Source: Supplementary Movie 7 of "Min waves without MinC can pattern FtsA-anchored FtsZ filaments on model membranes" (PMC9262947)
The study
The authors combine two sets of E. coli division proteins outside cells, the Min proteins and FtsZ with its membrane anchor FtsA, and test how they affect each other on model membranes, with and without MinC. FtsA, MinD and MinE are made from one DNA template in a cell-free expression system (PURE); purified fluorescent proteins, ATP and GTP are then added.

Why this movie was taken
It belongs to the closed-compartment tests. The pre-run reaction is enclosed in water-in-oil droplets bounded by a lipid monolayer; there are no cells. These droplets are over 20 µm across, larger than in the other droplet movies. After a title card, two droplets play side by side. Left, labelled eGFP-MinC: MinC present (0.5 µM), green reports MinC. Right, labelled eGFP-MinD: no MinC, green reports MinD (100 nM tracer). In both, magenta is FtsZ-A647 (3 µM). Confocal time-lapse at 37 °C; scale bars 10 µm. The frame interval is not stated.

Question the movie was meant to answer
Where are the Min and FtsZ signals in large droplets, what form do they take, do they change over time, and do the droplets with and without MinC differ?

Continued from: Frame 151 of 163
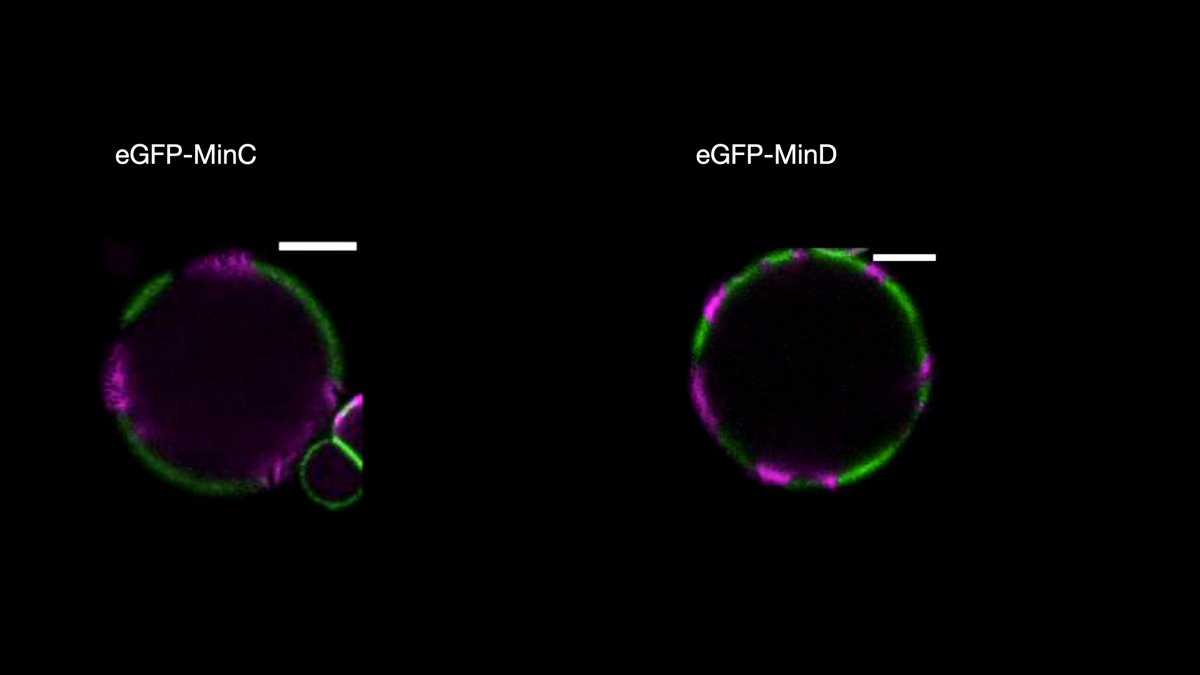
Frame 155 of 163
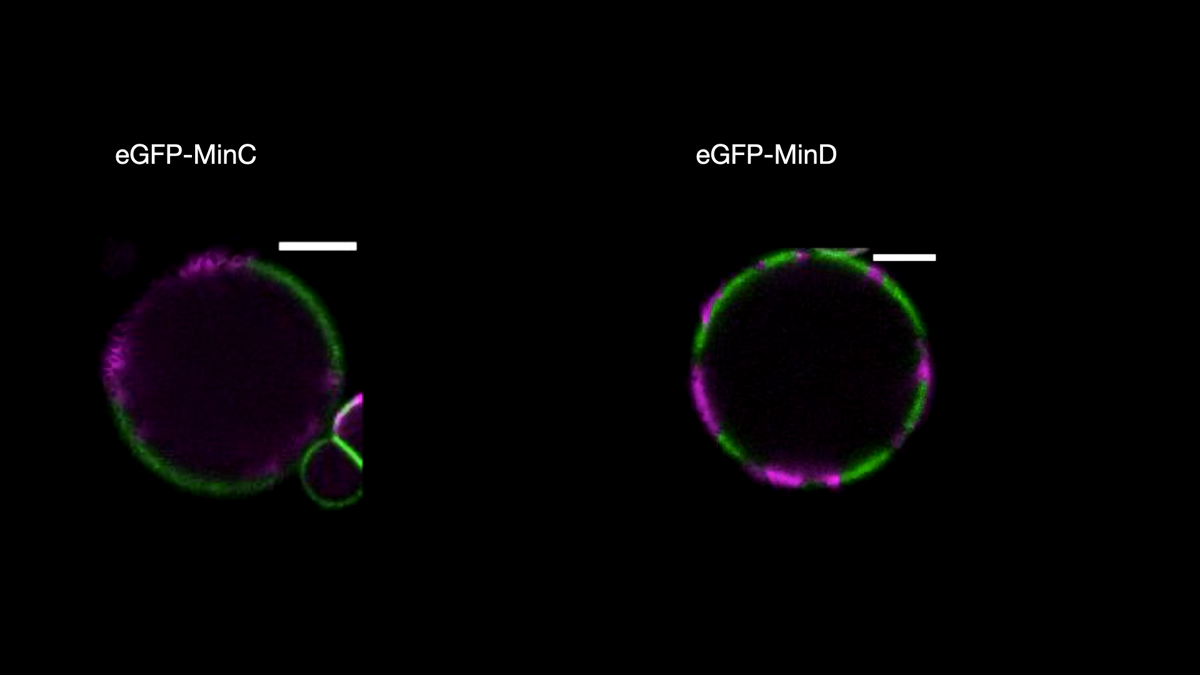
With MinC, the replay shows Min release and FtsZ assembly as two separate steps again. The short old eGFP-MinC arc drops to a trace while its membrane is still bare. Only later does a thin, weak FtsZ layer span the gap, with strand-like signal reaching up from the left patch. FtsZ therefore is probably not needed to push MinD-MinC off; MinE-driven release more likely frees lipid that FtsA-FtsZ then occupies. At the rear of both FtsZ bands, pale mixed signal marks MinD-MinC moving in among filaments that are weakening, and FtsZ near the neighbouring droplets fades further.

Without MinC, exchange continues in several small zones. MinD strengthens below the small right-hand FtsZ patch but thins just above it, and the patch enlarges slightly on that upper side, so its earlier downward travel has stalled or begun to reverse. MinD also withdraws from the upper end of the lower-right arc, leaving weak FtsZ, while the upper-left patch narrows and dims as MinD extends over its rear.

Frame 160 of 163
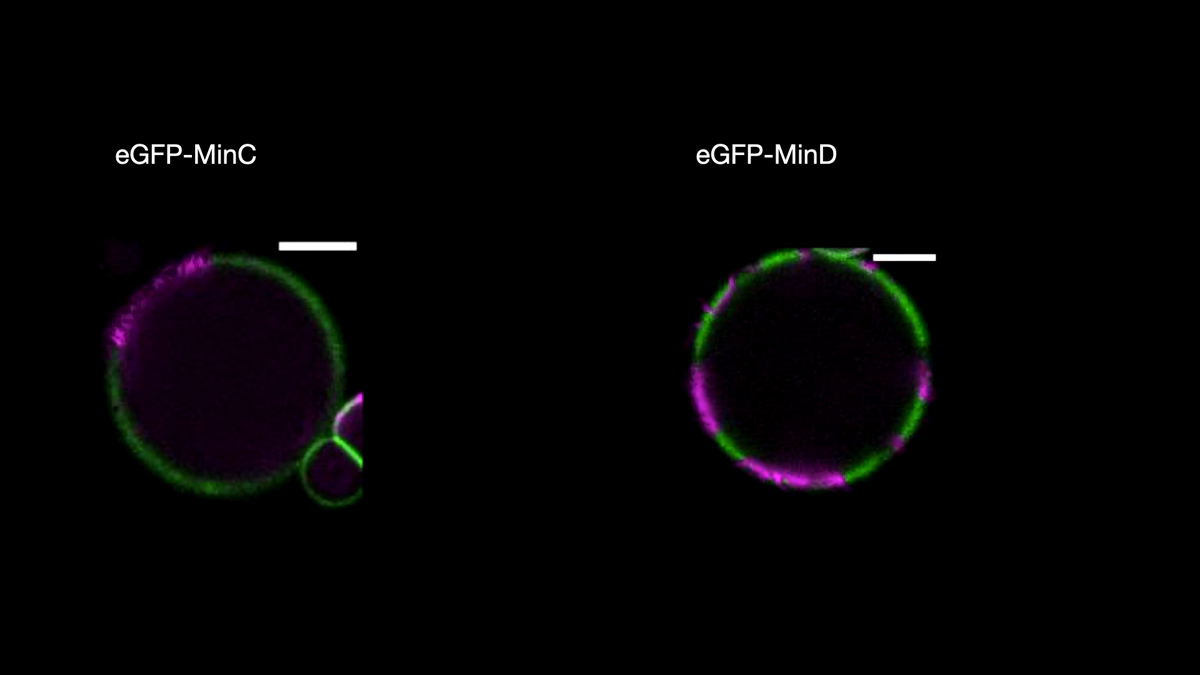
With MinC, the replay joins the two FtsZ bands: a looped mesh thickens across the membrane freed by the old Min layer, while eGFP-MinC takes over the rear of each band. At both rears a weak, mixed Min layer comes first and then strengthens as FtsZ disappears, so MinD-MinC probably accumulates while removing filaments. FtsZ haze lingers on the luminal side of the lower layer, and the last traces near the neighbouring droplets fade. FtsZ is again confined to one zone.

Without MinC, the upper-left FtsZ patch narrows into a thin, straight strand angled off the rim as eGFP-MinD fills the membrane beside it. MinD probably displaces FtsA-FtsZ from lipid while the bundle stays intact; without MinC to antagonise FtsZ, detachment need not mean disassembly. The bottom patches now join into one band as the MinD between them disappears, so closure was delayed, not prevented. The right-hand patch edges downward with MinD behind it, so its apparent reversal was brief.

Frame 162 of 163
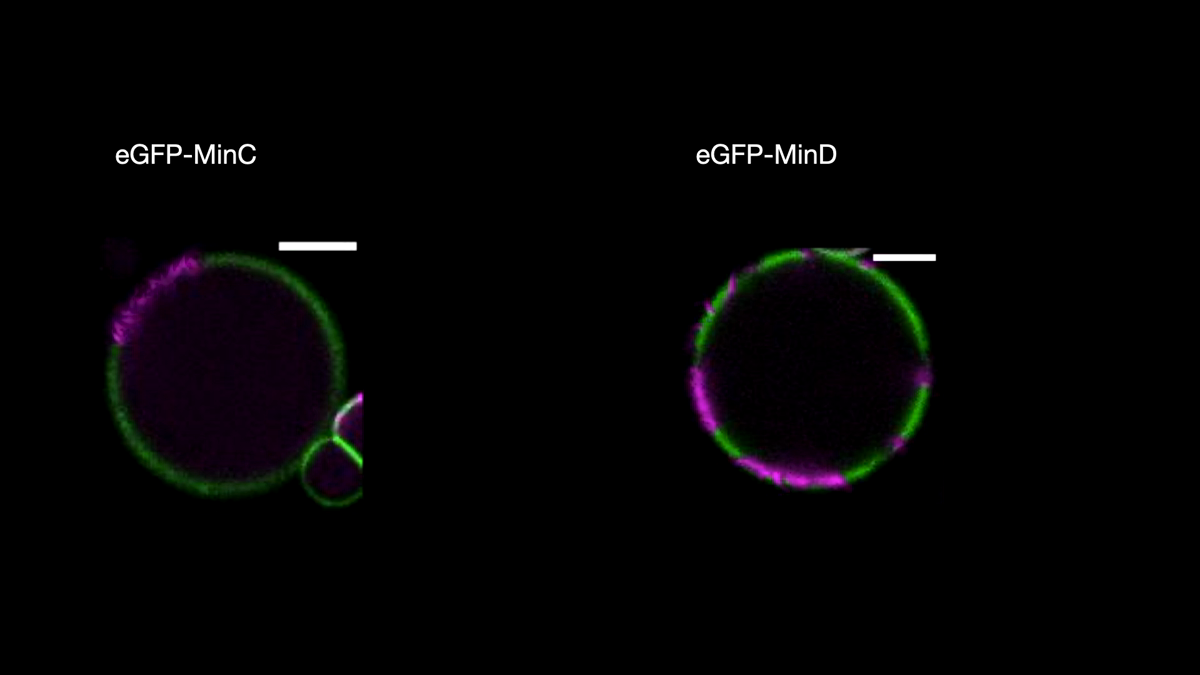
With MinC, the joined FtsZ zone consolidates while MinD-MinC trims its ends. The sparse middle fills into a more even mesh of short, bundle-like strands, and the upper end recedes slightly before the incoming eGFP-MinC. The FtsZ haze inside the lower Min layer also fades. Continued assembly on recently freed lipid, with displaced FtsZ dispersing into the lumen, would explain both. This is still the replay, so it adds no new cycle.

Without MinC, eGFP-MinD keeps taking over FtsZ membrane. The angled upper-left strand is now short, separate pieces, so it did not stay intact as I suggested; its break-up could reflect MinD-driven detachment, FtsZ's own turnover or parts leaving the optical section. The right-hand patch shrinks to a small remnant as MinD rises from below, while the bottom and lower-left bands hold. FtsZ thus remains in several zones here but only one with MinC, although MinD alone can still displace it.

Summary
MinD binds the lipid monolayer with ATP, MinE probably releases it, and FtsA-anchored FtsZ occupies whatever membrane Min leaves free. Only frame numbers are available for timing. The droplets are about 30 µm (with MinC) and 36 µm (without) across.

With MinC, a continuous eGFP-MinC rim (frame 72) opens by frame 79, and an FtsZ mesh fills the gap. New Min layers then invade FtsZ (83–92) while the old layer shrinks and collapses (96–100). FtsZ bands converge into one zone (105–111), which dims throughout as MinD-MinC closes over it (117–124). The clip restarts at frame 125, so only one sequence was observed.

Without MinC, MinD and FtsZ already divide the rim at frame 72. MinD enters FtsZ patches (79–87), a whole MinD arc detaches near frame 111, MinD rebinds inside FtsZ by 117, and bands travel (117–132). An inward-bent FtsZ strand near 124 lasts one image. The bottom patches join by 160, and the upper-left FtsZ is in pieces at 162. FtsZ always keeps several zones.

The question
Both signals lie mainly at the membrane, with little overlap. Min forms smooth arcs; FtsZ forms meshes or bundle-like bands, sometimes looped (92, 143), with some signal reaching into the lumen. Both patterns change over time, and Min displaces FtsZ with or without MinC (92, 117, 162). With MinC, FtsZ passes from extensive mesh to a single zone to near absence (92, 111, 124); without it, several FtsZ zones persist.

The movie answers location, form and change clearly, but the MinC comparison only partly. It shows one main droplet per condition, different green reporters, no stated interval, a replayed MinC clip and single optical sections. In another movie of this study, large droplets with MinC also hold several FtsZ zones at once, so zone number cannot be credited to MinC. Differences in Min dynamics between droplets could contribute.

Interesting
1. MinD-MinC rebinds within dense FtsZ, and MinD does so without MinC (79, 92, 117, 143). FtsZ may leave enough free lipid for MinD to nucleate. I am confident of the pattern, less of the cause, because a wave could enter from outside the section. Fast volumetric imaging and varied FtsA density would test this.

2. In both droplets, retreating Min usually leaves bare membrane before FtsZ appears (with MinC 79–100; without it 83–100, 135–139), whereas advancing Min often meets or mixes with FtsZ (100, 105, 155). FtsZ assembly probably lags Min release; residual MinD or MinE could also delay it. Because both droplets show it, MinC need not cause the delay. Confidence is moderate. Labelled MinE and FtsA, with timed edge profiles, would distinguish these.

3. FtsZ haze lies luminal to advancing Min with MinC (83, 92) and, more weakly, without it (79, 81). It may be FtsZ pushed off lipid, but haze also accompanies dense FtsZ before Min arrives, so filaments projecting inward are an alternative. Whether MinC speeds disassembly of displaced FtsZ is open. Tracking single FtsZ molecules and testing a MinC mutant that binds MinD but not FtsZ would help.

